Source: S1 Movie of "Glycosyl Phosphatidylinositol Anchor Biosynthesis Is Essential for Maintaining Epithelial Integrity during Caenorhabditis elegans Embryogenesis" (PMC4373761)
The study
The authors use a temperature-sensitive mutant of pigv-1, a gene for an enzyme that helps make GPI anchors (glycolipids that tether some proteins to the outside of the cell membrane), to ask what these anchors do during Caenorhabditis elegans embryogenesis. They film living embryos and compare mutants with wild type.

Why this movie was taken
It is the wild-type reference for a matching mutant movie, filmed during epidermal morphogenesis. The embryo expresses AJM-1::GFP, which marks the apical junctions of epithelial cells and so outlines epidermal cells. Single panel, spinning disk confocal; signal appears dark on a pale background. The matching figure panels are maximum intensity projections of the epidermis; the movie is probably the same, but its caption does not say. The printed clock runs from 0 to 150 min over 26 frames, about 6 min apart if evenly spaced. No scale bar is visible; temperature and orientation are not stated for this movie.

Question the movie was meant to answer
How do the outlines and arrangement of the epidermal cells, and the shape of the embryo, change over time in a wild-type embryo?

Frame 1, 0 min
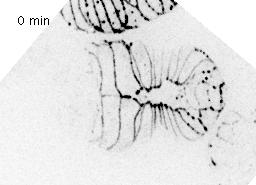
This is the embryonic epidermis of *C. elegans* in mid-morphogenesis, a single-layered epithelium that arises dorsally and must spread around the embryo to seal it ventrally. AJM-1::GFP reports the apical junctions, so it outlines epidermal cells but leaves the underlying neuroblasts and muscle unseen. From other work, two pairs of anterior leading cells crawl to the ventral midline on actin-rich protrusions, using neuroblasts as substrate. The pocket cells behind them then close the remaining gap, probably with help from an actomyosin purse string. Once sealed, the epidermis constricts circumferentially through actin bundles anchored at its junctions, squeezing the embryo into a worm. Here GPI-anchor synthesis is intact, so this embryo sets the normal course against which loss of PIGV-1 will be judged.

The embryo is in ventral enclosure, apparently seen from its ventral side. Two broad cell pairs, probably the leading cells, already meet at the midline. One pair shares a strong, short junction and the pair farther from the pocket only a faint one, which may still be maturing. Beside them the ventral pocket remains open, rimmed by AJM-1-rich margins where narrow cells converge, consistent with their tips being drawn together. No epidermal outlines are visible beyond the leading cells, so the head is probably still uncovered. The striped epithelium alongside belongs to a neighbouring embryo.

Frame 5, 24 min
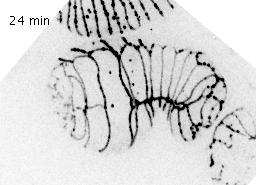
The ventral epidermis seals during this interval, turning two free edges into a nearly continuous sheet. The pocket margins close fastest in the first 12 minutes, and the middle joins before the ends. By 24 min AJM-1 forms a dense seam where opposing pocket cells have joined, with a thin slit still open at its posterior end. The drawing together of cell tips fits purse-string closure, though actomyosin is unlabelled.

A small AJM-1 ring appears at the anterior end by 12 min, where a narrow left-right cell pair meets, and shrinks without vanishing. It could be a last gap, but from other work the epidermal cells G2 and W adjoin the excretory pore cell (PMC4970718), so the ring is perhaps the forming pore.

The leading pair next to the pocket loses its strong midline junction by 6 min, leaving a lasting AJM-1 punctum and one broad cell across the midline. This is probably cell fusion, as described for ventral hyp7 precursors. The pair in front keeps its faint junction, which has not strengthened, so my idea that it was maturing gains no support.

Fine outlines and puncta now appear farther anterior, so the head epidermis is probably spreading forward. The ventral side begins to indent toward the comma shape, while dorsolateral junctions become visible as the embryo probably rolls.

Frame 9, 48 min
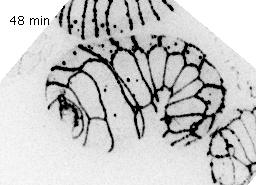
The embryo has begun to elongate: it passes comma stage and curls its tail ventrally, toward about 1.5-fold. The sealed epidermis now probably works as a contractile sleeve. The posterior ventral cells shorten around the circumference and their dorsal ends broaden, so tall slivers become wedges fanned around the bend, though tilting exaggerates this. Folding is gradual until 36 min, then quick, as the shallow ventral curve becomes a deep cleft that hides part of the midline.

The seal holds under this strain, with no junction visibly tearing. The slit at the posterior end of the ventral seam narrows to a tiny AJM-1 ring, which persists to 42 min and condenses to a dense node by 48 min. It could be the last gap closing, but its position at the rear of the wedge row also fits a forming rectal opening.

The anterior leading pair keeps its midline junction, now clearer, which restores some support for maturation. At the head tip, scattered puncta become dense lines, probably anterior epidermis or mouth epithelium assembling junctions. Thick-bordered polygons along the tail are probably seam cells, exposed as the embryo turns.

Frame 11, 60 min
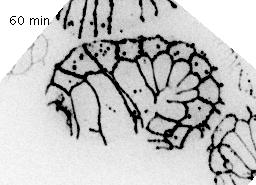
The embryo keeps elongating at about 1.5-fold, its tail folding ventrally toward the head while it rolls further onto its side. Large cells with thick AJM-1 borders now form a nearly continuous row from head to tail, matching seam cells. From other work, seam cells generate much of the actomyosin tension, which actin bundles in dorsal and ventral cells transmit around the body. The ventral wedges crowd into the bend, and their midline ends disappear into the cleft.

The anterior leading pair now opens its midline junction. It was intact at 54 min, but by 60 min only a stub remains on the posterior border while flanking borders stay sharp. This is probably fusion, so I was wrong to favour maturation. The ventral border of the broad cell behind the narrow sliver fades more gradually; fusion or rotation could explain that.

The dense posterior seam node is no longer distinct, leaving its identity unresolved. Short stubs dorsal to the seam row are probably dorsal-cell junctions curving out of view or disappearing through fusion.

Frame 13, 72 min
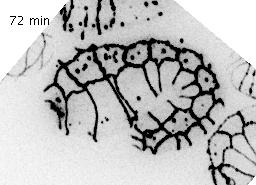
The embryo keeps elongating, its tail advancing steadily toward the head as its flank rolls into view. The lateral row now resolves into ten thick-bordered cells, matching the ten seam cells (H0 to T) known on each side. None divides or swaps neighbours, and most stay polygonal, so their expected strong stretching along the body is not yet evident.

The posterior dorsal junctions lengthen beyond the seam, and stubs appear dorsal to the head seam cells, so rolling is bringing these junctions into view. The ventral wedges meanwhile lose their midline ends, and the last closed ventral outline near the tail opens by 66 min. Rotation into the cleft is likelier than fusion, because these are probably P cells, which remain separate in embryos.

The stub of the anterior leading pair's midline junction shrinks nearly to a punctum, strengthening the case for fusion. In the embryo above, whose dorsal side faces us, several junctions break into AJM-1 puncta while the remaining ones hold their place. Fusion is therefore likelier than movement, and from other work dorsal hyp7 cells fuse between the comma and twofold stages (PMC5612239).

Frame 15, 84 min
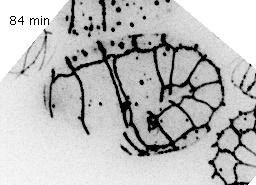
The embryo suddenly rolls back around its long axis, carrying the seam row to the dorsal edge and bringing the ventral epidermis into view. It barely moves until 78 min, and the whole turn is complete by 84 min. Such abruptness suggests a muscle twitch rather than epidermal shape change; from other work, body-wall muscle starts contracting near this stage, though muscle is unlabelled here.

The roll works as a test of earlier readings. The posterior ventral wedges reappear with closed midline ends, so these probable P cells had rotated into the cleft and did not fuse. The narrow sliver now reaches a dense AJM-1 node, probably at the midline, and continues beyond it, suggesting a left-right pair still separate. The broad cells in front and behind show no midline junction, so fusion now looks likelier for both.

A looped AJM-1 cluster lies behind the last ventral wedges, probably the rectal opening and perhaps the earlier posterior node. The turned view prevents a fair measure of elongation.

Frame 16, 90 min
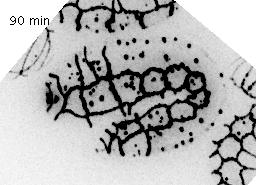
The embryo rolls back onto its flank and now lies close to twofold, with its tail doubled under the trunk and reaching well toward the head. Rolling in both directions within 12 minutes, while the embryo above also turns its seam row into view, fits the suggested muscle twitching better than steady epidermal change. From other work, muscle activity begins at about 1.7- to 1.8-fold (PMC11189629).

The seam row again resolves into about ten separate, thick-bordered cells. The two that meet the narrow ventral sliver are still about as long as they are wide (ratios 1.0 to 1.2, as at 72 min), and those at the bend look foreshortened. Only the first head cell and the tail-limb cells reach 1.5 to 1.8, so strong axial stretching is still not evident. The ventral P-cell territory is again squeezed into the cleft, showing only junction stubs.

Dorsal to the trunk seam, AJM-1 now marks scattered puncta rather than cell outlines, whereas head junctions remain continuous and two dorsal junctions persist beside the tail. This probably reflects dorsal cells fusing into the hyp7 syncytium, as the embryo above did at a similar stage. The puncta may be junction remnants; those within seam cells are unexplained.

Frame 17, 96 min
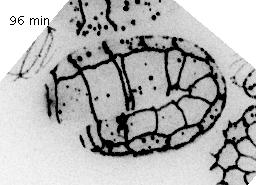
The embryo rolls again, bringing the ventral epidermis of trunk and tail into view and tipping the seam row to the outer edge. This third reversal since 78 min strengthens the case for muscle twitching, particularly as the embryo above has turned as well.

Six separate ventral cells now run from behind the broad cell, around the bend, to the looped AJM-1 cluster. That number matches the six P cells known on each side, and their closed midline ends show the seal has held through folding. They remain narrow wedges at the bend but are broad blocks along the tail, probably reflecting local bending. The cluster's place just behind the last one supports a rectal opening.

The broad cell still lacks a continuous midline junction, keeping only a short spur and nearby puncta, probably fusion remnants. The sliver again crosses an AJM-1 node, supporting an unfused pair.

Tail seam cells look longer along the body, perhaps the first axial stretching, though the new angle narrows them and may change foreshortening at the fold.

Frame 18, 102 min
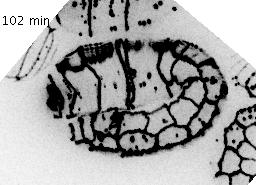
The embryo is now moving fast enough to blur itself. Head seam junctions spread into broad, comb-like bands and the mouth region into a dense patch, while tail outlines stay sharp. If this is a projection, the teeth are probably one junction caught at successive depths during a twitch, not AJM-1 build-up.

The folded embryo also rolls further. The head turns its ventral side up, and the tail brings its seam cells into fuller view. Its tail seam cells now look wider around the body, so the axial stretching I suggested at 96 min was probably largely tilt.

The node crossing the narrow sliver moves well into view, supporting a left-right pair meeting there. No continuous midline junction crosses the broad cells on either side, which strengthens the case for fusion. A small outline beyond the P-cell row at the bend is probably a P cell from the opposite side. The ventral seal shows no gap despite the twitching.

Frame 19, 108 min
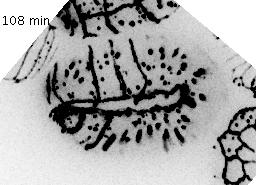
The embryo twists over in its largest roll yet, turning what is probably its dorsal epidermis toward us on both limbs of the fold. The ventral cells and rounded seam cells seen at 102 min vanish together, too quickly for remodelling, so this is probably another muscle-driven turn.

The new view strengthens the case for hyp7. Trunk and tail show no closed outlines, only AJM-1 puncta and short bars fanning around the bend. That is what dorsal junctions left behind after fusion should look like, although the fusion itself happened out of view. In the head, complete transverse junctions persist with puncta between them, probably the borders of separate head syncytia (hyp5 and hyp6 are known examples).

Two dense AJM-1 lines flank a narrow strip between the limbs and meet at the bend. They are probably seam margins bordering the cleft, or a seam row seen edge-on. A thick ring near the tail end remains unidentified. The turned view again prevents measuring elongation.

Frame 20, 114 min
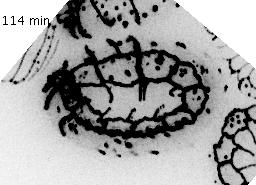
The embryo untwists back onto its flank, and the seam epithelium survives the 108 min turn with its cell order and junctions intact. About nine thick-bordered cells now form a loop around the fold, the rest probably buried in the dense AJM-1 at the head. This rapid return again fits muscle twitching better than remodelling.

Three transverse head junctions still meet the row's dorsal border, and its first cell-cell junctions line up with the crossbars in the earlier strip. That strip was therefore probably the seam row seen edge-on. Outside the loop, trunk and tail show only puncta, as expected beside hyp7.

On the ventral side, the narrow sliver keeps its two closely paired borders between the broad cells, and P-cell junctions dip as stubs into the cleft. The tail now lies alongside the head, consistent with at least twofold elongation. Some trunk and tail seam cells look longer than wide, the best hint yet of axial stretching, though tilt narrows the tail cells and those at the bend remain compact.

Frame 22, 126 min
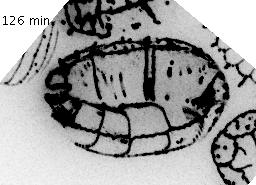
The embryo twists again, and its two limbs move separately. At 120 min the head seam cells stay sharp while the tail smears into a dense, comb-edged band. By 126 min the head has also turned, putting its seam row edge-on and its ventral side in view, as expected of local muscle contractions.

The seam cells begin to stretch along the body. At 120 min the two that meet the sliver are 1.7 to 1.8 times longer than wide, compared with 1.4 to 1.5 at 114 min and 1.0 to 1.2 at 90 min. Both face us fairly flat, so tilt is unlikely to explain all of this.

The tail at 126 min shows two adjoining rows of large cells with aligned crosswise junctions. These are probably left and right P cells meeting along an intact ventral midline, because their crosswise junctions are thinner than those between seam cells, though the outer row could be seam. The better-facing row is still compact (ratios 1.2 to 1.4); the outer row looks longer mainly because it curves away.

The broad head cells flanking the sliver show no midline junction, only puncta and transverse bars, strengthening the case for fusion. The bars could be stretched junction remnants or puncta smeared by movement. Dense AJM-1 fills half the sliver, obscuring its midline node. The tail lies nearly level with the head, fitting at least twofold.

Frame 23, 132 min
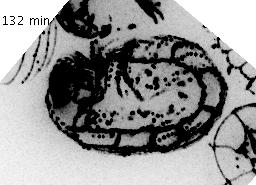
The embryo turns over again within one interval, carrying the paired ventral rows of the tail out of view and bringing a nearly continuous seam row onto the outer rim of the fold. Both limbs turn and the dense head AJM-1 smears, so another muscle-driven roll is likelier than remodelling. These seam borders are much thicker than those of the rows seen at 126 min, supporting my reading of those rows as left and right P cells.

The seam cells of the tail limb now form a strip of blocks clearly longer than wide. This strengthens the case for axial stretching, although their position on the curved rim also narrows them. Inside the loop, only AJM-1 puncta and slanting bars remain, with no closed P-cell outlines; this is probably dorsal epidermis with hyp7, as at 108 min. The evenly spaced beads within some seam cells may each be one moving punctum caught repeatedly, if this is a projection, rather than new junctions.

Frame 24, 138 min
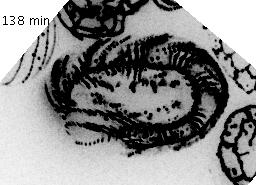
The embryo is now moving along most of its body at once, where earlier bursts blurred mainly one limb. AJM-1 at the seam borders splits into combs on both limbs and around the bend, while junctions in neighbouring embryos stay sharp, so the embryo itself is moving rather than the stage. At the bend, the teeth are crosswise bars repeated along the body, suggesting that the worm slides lengthwise inside its shell. On the outer limb, the lengthwise borders are doubled, as a roll would produce. Both fit increasingly widespread muscle contraction, though muscle is unlabelled.

A string of evenly spaced AJM-1 dots beside the outer limb is probably one punctum caught repeatedly, supporting that reading of the seam-cell beads at 132 min.

Inside the loop, AJM-1 still forms only puncta and bars, consistent with hyp7. The loop keeps its overall form with no obvious rupture, but smearing hides individual seam cells, so their axial stretching cannot be tested here.

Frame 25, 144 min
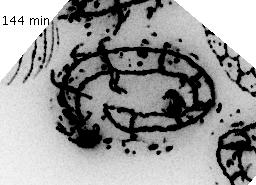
The embryo pauses and comes to rest on its flank, showing that its seam epithelium is intact after the widespread movement at 138 min. The AJM-1 combs and dot strings are gone, leaving smooth, continuous borders and a few isolated puncta, so they were movement and not junction breakdown.

The seam cells now give the clearest evidence yet of axial stretching. On the trunk limb, one broad, fairly flat-lying cell is well over twice as long as it is wide, which tilt alone explains poorly; a tail-limb cell is slimmer still, though partly tilted. Cells at the bend remain compact, as expected where the body folds. This is what circumferential constriction should produce, although actomyosin is unlabelled.

Two closely paired bars run into the loop from the trunk row, probably the sliver's borders, so the ventral side again faces inward. Puncta outside the tail row then fit hyp7. The dense hook of AJM-1 inside the bend is unidentified; it could be folded ventral junctions or the rectal opening.

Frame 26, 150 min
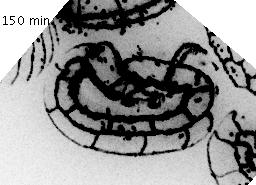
The embryo slides and twists inside its shell in one interval, giving the clearest sign yet that it has grown well beyond twofold. The sliver's paired borders, near the head 6 min ago, now arch outward close to the bend. The head has probably been drawn back while the posterior body wraps round the far side. A neighbour's fine junctions barely shift, so muscle-driven movement is likeliest, and this supports the sliding I suggested at 138 min.

Ventral epidermis now faces outward. A thick-bordered seam row runs beside thin-bordered, closed rectangular cells, probably P cells whose smooth outer edge may be the midline, supporting my 126 min reading. Many cells in both rows are two to three times longer than wide. Axial stretching therefore extends beyond the seam, as expected if circumferential constriction reshapes the whole epidermis, although tilt narrows some cells.

The dense AJM-1 tangle inside the loop could be head epithelium or folded junctions. No rupture is visible, so the wild-type seal apparently withstands elongation and vigorous movement.

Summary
The epidermis seals the embryo, then reshapes it into a worm while keeping its junctions continuous. AJM-1::GFP outlines show the ventral pocket narrowing fastest in the first 12 min and forming a seam by 24 min, apart from a posterior slit. This becomes a tiny ring, probably the forming rectal opening because a looped cluster later lies there, just behind the sixth P cell. Some paired ventral cells lose their midline junctions by 6 and 60 min, probably by fusion.

The tail curls ventrally, quickly between 36 and 48 min, reaching about 1.5-fold near 60 min. Ten seam cells are resolved at 72 min, and the embryo is near twofold by 90 min. Abrupt, reversing rolls begin by 84 min and become whole-body movement by 138 min, probably through muscle contraction, which is known to begin at about 1.7- to 1.8-fold (PMC11189629). Dorsal outlines give way to puncta, as expected of hyp7 fusion (PMC5612239); the embryo above shows this directly.

Seam cells keep their order and stretch progressively from about 114 min; probable P cells are clearly long by 150 min. From other work, actomyosin tension in the seam and circumferential actin bundles drive elongation, but neither is labelled here.

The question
The movie answers this clearly in kind, but only partly in quantity. Ventral cells converge from free edges (0 min) to a seam (24 min), then become wedges around the bend (48 to 72 min), broad blocks along the tail (96 to 126 min) and long blocks (150 min). The seam cell just behind the narrow ventral sliver has a length-to-width ratio of about 1.2 at 72 and 90 min, 1.4 at 114, 1.8 at 120 and 2.7 at 144 min, without visible division or neighbour exchange in the row. The main rearrangement is loss of shared junctions, probably by fusion. The embryo passes from open pocket through comma and 1.5-fold to beyond twofold, without visible rupture. Rolling, folding and the missing scale bar prevent reliable measures of body length or its rate.

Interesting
1. The narrow ventral sliver keeps its borders and a left-right midline contact, marked by an AJM-1 ring at 12 min and a node until at least 102 min, while its broad neighbours lose their midline junctions. The pair is probably G2 and W, and the ring the excretory pore, which those cells adjoin (PMC4970718). This would reflect cell-specific control of fusion. I am fairly confident of the difference, less so of cell identity. Lineage tracing, a pore-cell marker and *eff-1* mutants would test it.

2. Abrupt rolling starts by 84 min, before seam stretching is measurable at 114 to 120 min. Muscle may help drive later elongation; other work shows that muscle-defective embryos arrest at twofold (PMC13072950). The order is moderately sure, since tilt could hide early stretching; causation is untested. Compare seam-cell shape in three dimensions in wild-type and muscle-defective embryos, with muscle labelled.

3. AJM-1 puncta lie inside seam-cell outlines from about 48 min, and inside some ventral cells from 6 min, away from borders. They could be junction material in transit, reporter aggregates or overlying structures. Their presence is certain, their meaning is not. Endogenously tagged AJM-1, a second junction marker and optical sections would distinguish these.

